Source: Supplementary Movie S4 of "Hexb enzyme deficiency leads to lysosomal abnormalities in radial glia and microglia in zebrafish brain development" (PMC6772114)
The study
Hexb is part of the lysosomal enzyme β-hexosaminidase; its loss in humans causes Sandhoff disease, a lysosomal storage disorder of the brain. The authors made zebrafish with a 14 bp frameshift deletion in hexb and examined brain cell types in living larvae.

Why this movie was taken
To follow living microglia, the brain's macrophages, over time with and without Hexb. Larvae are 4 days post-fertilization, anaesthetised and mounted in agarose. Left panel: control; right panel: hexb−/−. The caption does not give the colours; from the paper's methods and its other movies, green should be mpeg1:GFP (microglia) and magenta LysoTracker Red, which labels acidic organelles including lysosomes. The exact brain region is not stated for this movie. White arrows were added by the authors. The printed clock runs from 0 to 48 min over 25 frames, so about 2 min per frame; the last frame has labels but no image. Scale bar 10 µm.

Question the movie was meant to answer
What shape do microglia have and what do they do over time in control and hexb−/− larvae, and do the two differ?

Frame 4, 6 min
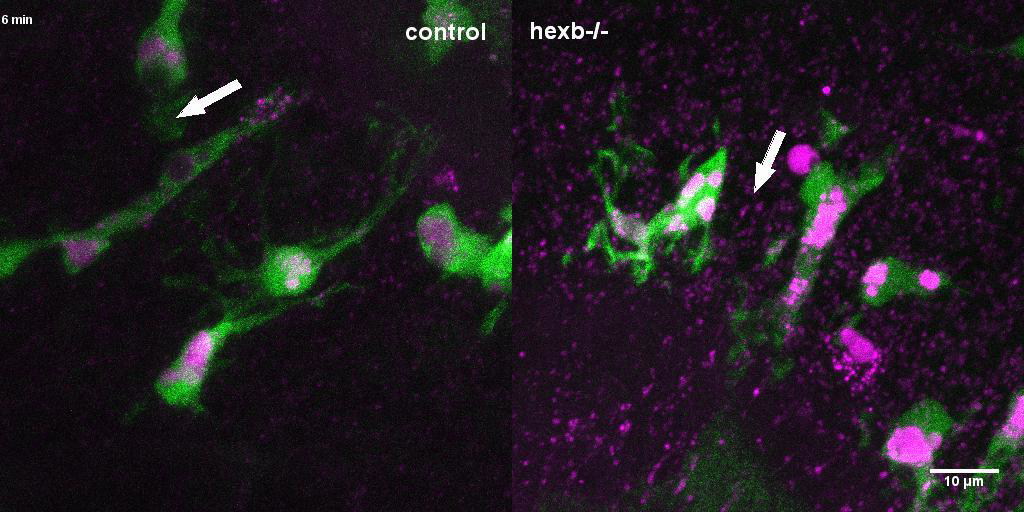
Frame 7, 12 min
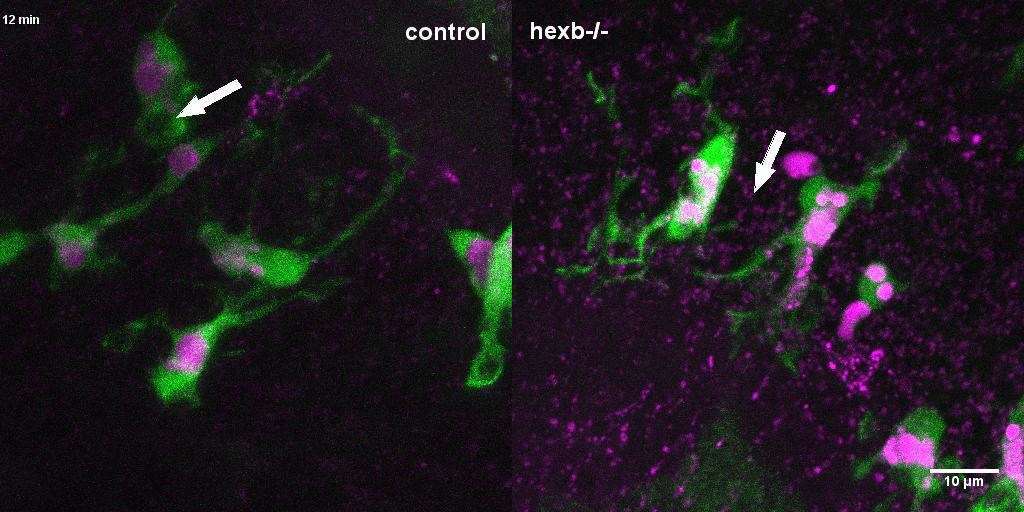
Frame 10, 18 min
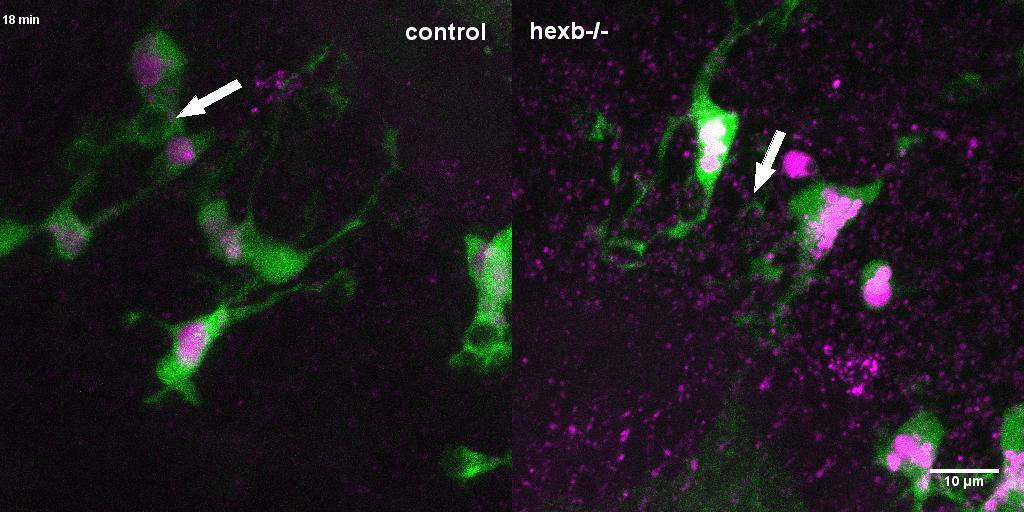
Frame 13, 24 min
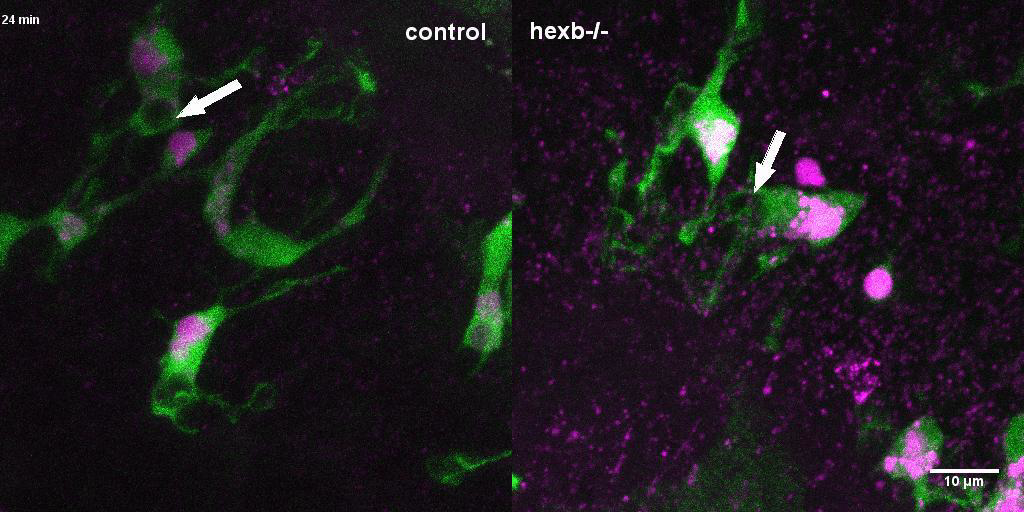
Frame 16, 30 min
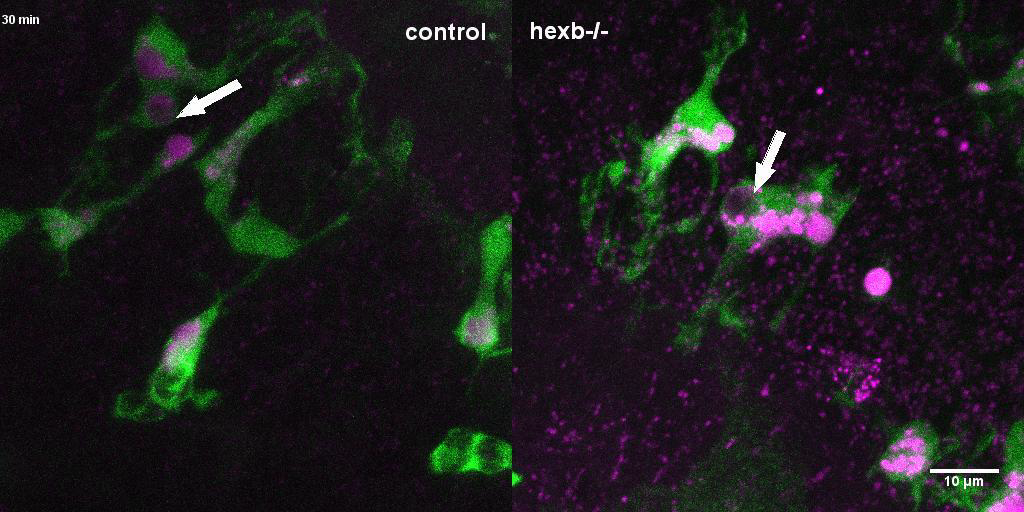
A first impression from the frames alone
A small microglial cell becomes a nearly GFP-free, immobile acidic sphere. Seen: the cell begins with GFP-positive cytoplasm and two acidic compartments. Its compartments become one smooth sphere by 20-22 min, its GFP rim is almost gone by about 24 min, and the sphere then hardly moves or changes to 46 min. A bright extracellular punctum nearby stays in focus and in place, which argues against a large focus shift of the whole field. Inference: the cytoplasm may be stretched to a thin film by its contents, the cell may have died or lost GFP, or it may have moved away in depth and left behind an acidic residual body. The last option would be a way for overloaded microglia to shed lysosomal material.

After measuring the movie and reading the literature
Microglial cell part shrinks to an acidic ball
In one zebrafish larva lacking Hexb, one small piece of microglia took up an acidic body, its acidic compartments seemed to merge into one ball about 4 µm wide, and most of its green cytoplasm disappeared from view, but faint green signal stayed on one side of the ball, so shedding or death is not shown.

Microglia in the larval fish brain swallow dying cells and gather the remains in acidic compartments. The question was whether one small hexb-/- microglial cell turned into, or left behind, an isolated acidic ball. All counts are small: 1 event in 1 larva. Attachment, membrane, nucleus and death could not be tested.

What is seen. A GFP-positive body with two LysoTracker-positive compartments retracts. A third acidic compartment, nearly without green signal, leaves the rosette of puncta, passes up a thin GFP process and joins it. By frame 11 (20 min) there is one smooth sphere. Its volume (12,752-13,564 px3) roughly fits the three compartments together (15,815), then falls to 8,476. Overlap in projection cannot be excluded. The green rim drops from about 40 in frame 10 to 18 in frame 12, then 10-19. The sphere moves with the tissue (8 against 11 px of drift), so 'immobile' is right. A neighbour's steady GFP argues against bleaching or a focus jump.

'Nearly GFP-free' holds for the rim only. At matched LysoTracker brightness the core reads 66-82 in green against 24-29 in a nearby acidic body clear of microglia. Averaged frames show faint GFP beside the ball all through frames 12-19, above empty tissue, and a thin process to frame 16. From frame 20 green signal grows around it.

Against my reading: no tether to a soma is resolved in frames 14-19. In frames 20-21 the late green joins the elongated neighbour at low thresholds, so another cell may be arriving; in frames 22-24 it joins neither tested neighbour.

Comparisons. Four other acidic bodies with little green around them all appear to end in GFP-positive material. Two are firm: one in S1, retrieved along a branch, and the rosette body. Two are by eye at the last step, one of them in the control panel, where the rim falls from 35 to 12. So the look is not limited to hexb loss.

I favour engulfment, merging and withdrawal with contact kept (about 60%). Microglial death is the main rival (about 20%; PMC11524473 describes retraction and rounding before a burst, a check, not seen here). A shed residual body has about 10%.

The caption speaks only of normal shape and phagocytic activity; Figs 1-4 do not plot this event. The nearest opened paper is PMC9674339, phagosomes formed at branch tips and carried to the soma. What remains new is one mutant ball that stays put for 26 min with little green cytoplasm.

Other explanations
1. Microglial cell death with condensation (about 20%; 1 event, no death marker). For: retraction, rounding, shrinkage and arrest match the sequence before bursting in PMC11524473; volume falls about 35% from frame 11 to 24. Against: no burst or GFP+ fragments in 26 min; LT stays strong.
2. Acidic residual body shed or left behind (about 10%; separation seen in 0 of 1 event). For: fixed in tissue, low rim, no resolved tether; late GFP may be another cell arriving. Against: persistent faint GFP beside it and residual core green.
3. Cytoplasm stretched to a film in place (about 5%). For: core green fits a thin cover. Against: the ball shrinks rather than swells; summed GFP near it falls to about 18% (216 to 39), though the early value may include nearby processes.
4. Global focus shift, bleaching or bleed-through (under 5%). Against: checks. A slow z-drift may add to late changes.

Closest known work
NEAREST: PMC9674339 (passages opened): zebrafish microglia form phagosomes at tips of branches (mean about 20 µm) and transport them to the soma. Same: acidic or dead cargo handled in a thin branch. Left as new: one hexb-/- case where the ball stays in place for 26 min with little GFP around it.
PMC13250125 (passages opened): cites zebrafish work showing phagosomes fuse with one compartment, the gastrosome. Same: merging. Differs: no GFP loss; our sphere's identity is untested.
PMC11524473 (passages opened): developmental microglia halt, retract, round up, burst and are eaten by others. Same: retraction and rounding. Differs: no burst.
PMC10820749 (passages opened): Müller glia pass dying cells to microglia; LysoTracker marks engulfed cells. Same: possible hand-over of an acidic body. Differs: retina; our donor is unlabelled.
PMC7764620 (abstract opening in search only): lysosomal exocytosis. I found no paper showing microglia leaving a whole 4 µm acidic body.

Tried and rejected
Global defocus or bleaching as cause of GFP loss. Bleed-through as the whole source of core green. Sphere displacement as migration (follows drift). Rows in a check near (147,775) are the white arrow and were ignored. Attached-GFP areas in frames 1 and 20 join the elongated neighbour and were not used. Late-GFP ownership was tested at seven thresholds and stayed unresolved. The volume budget before frame 6 is unusable because the rosette is included. S5 uninformative.

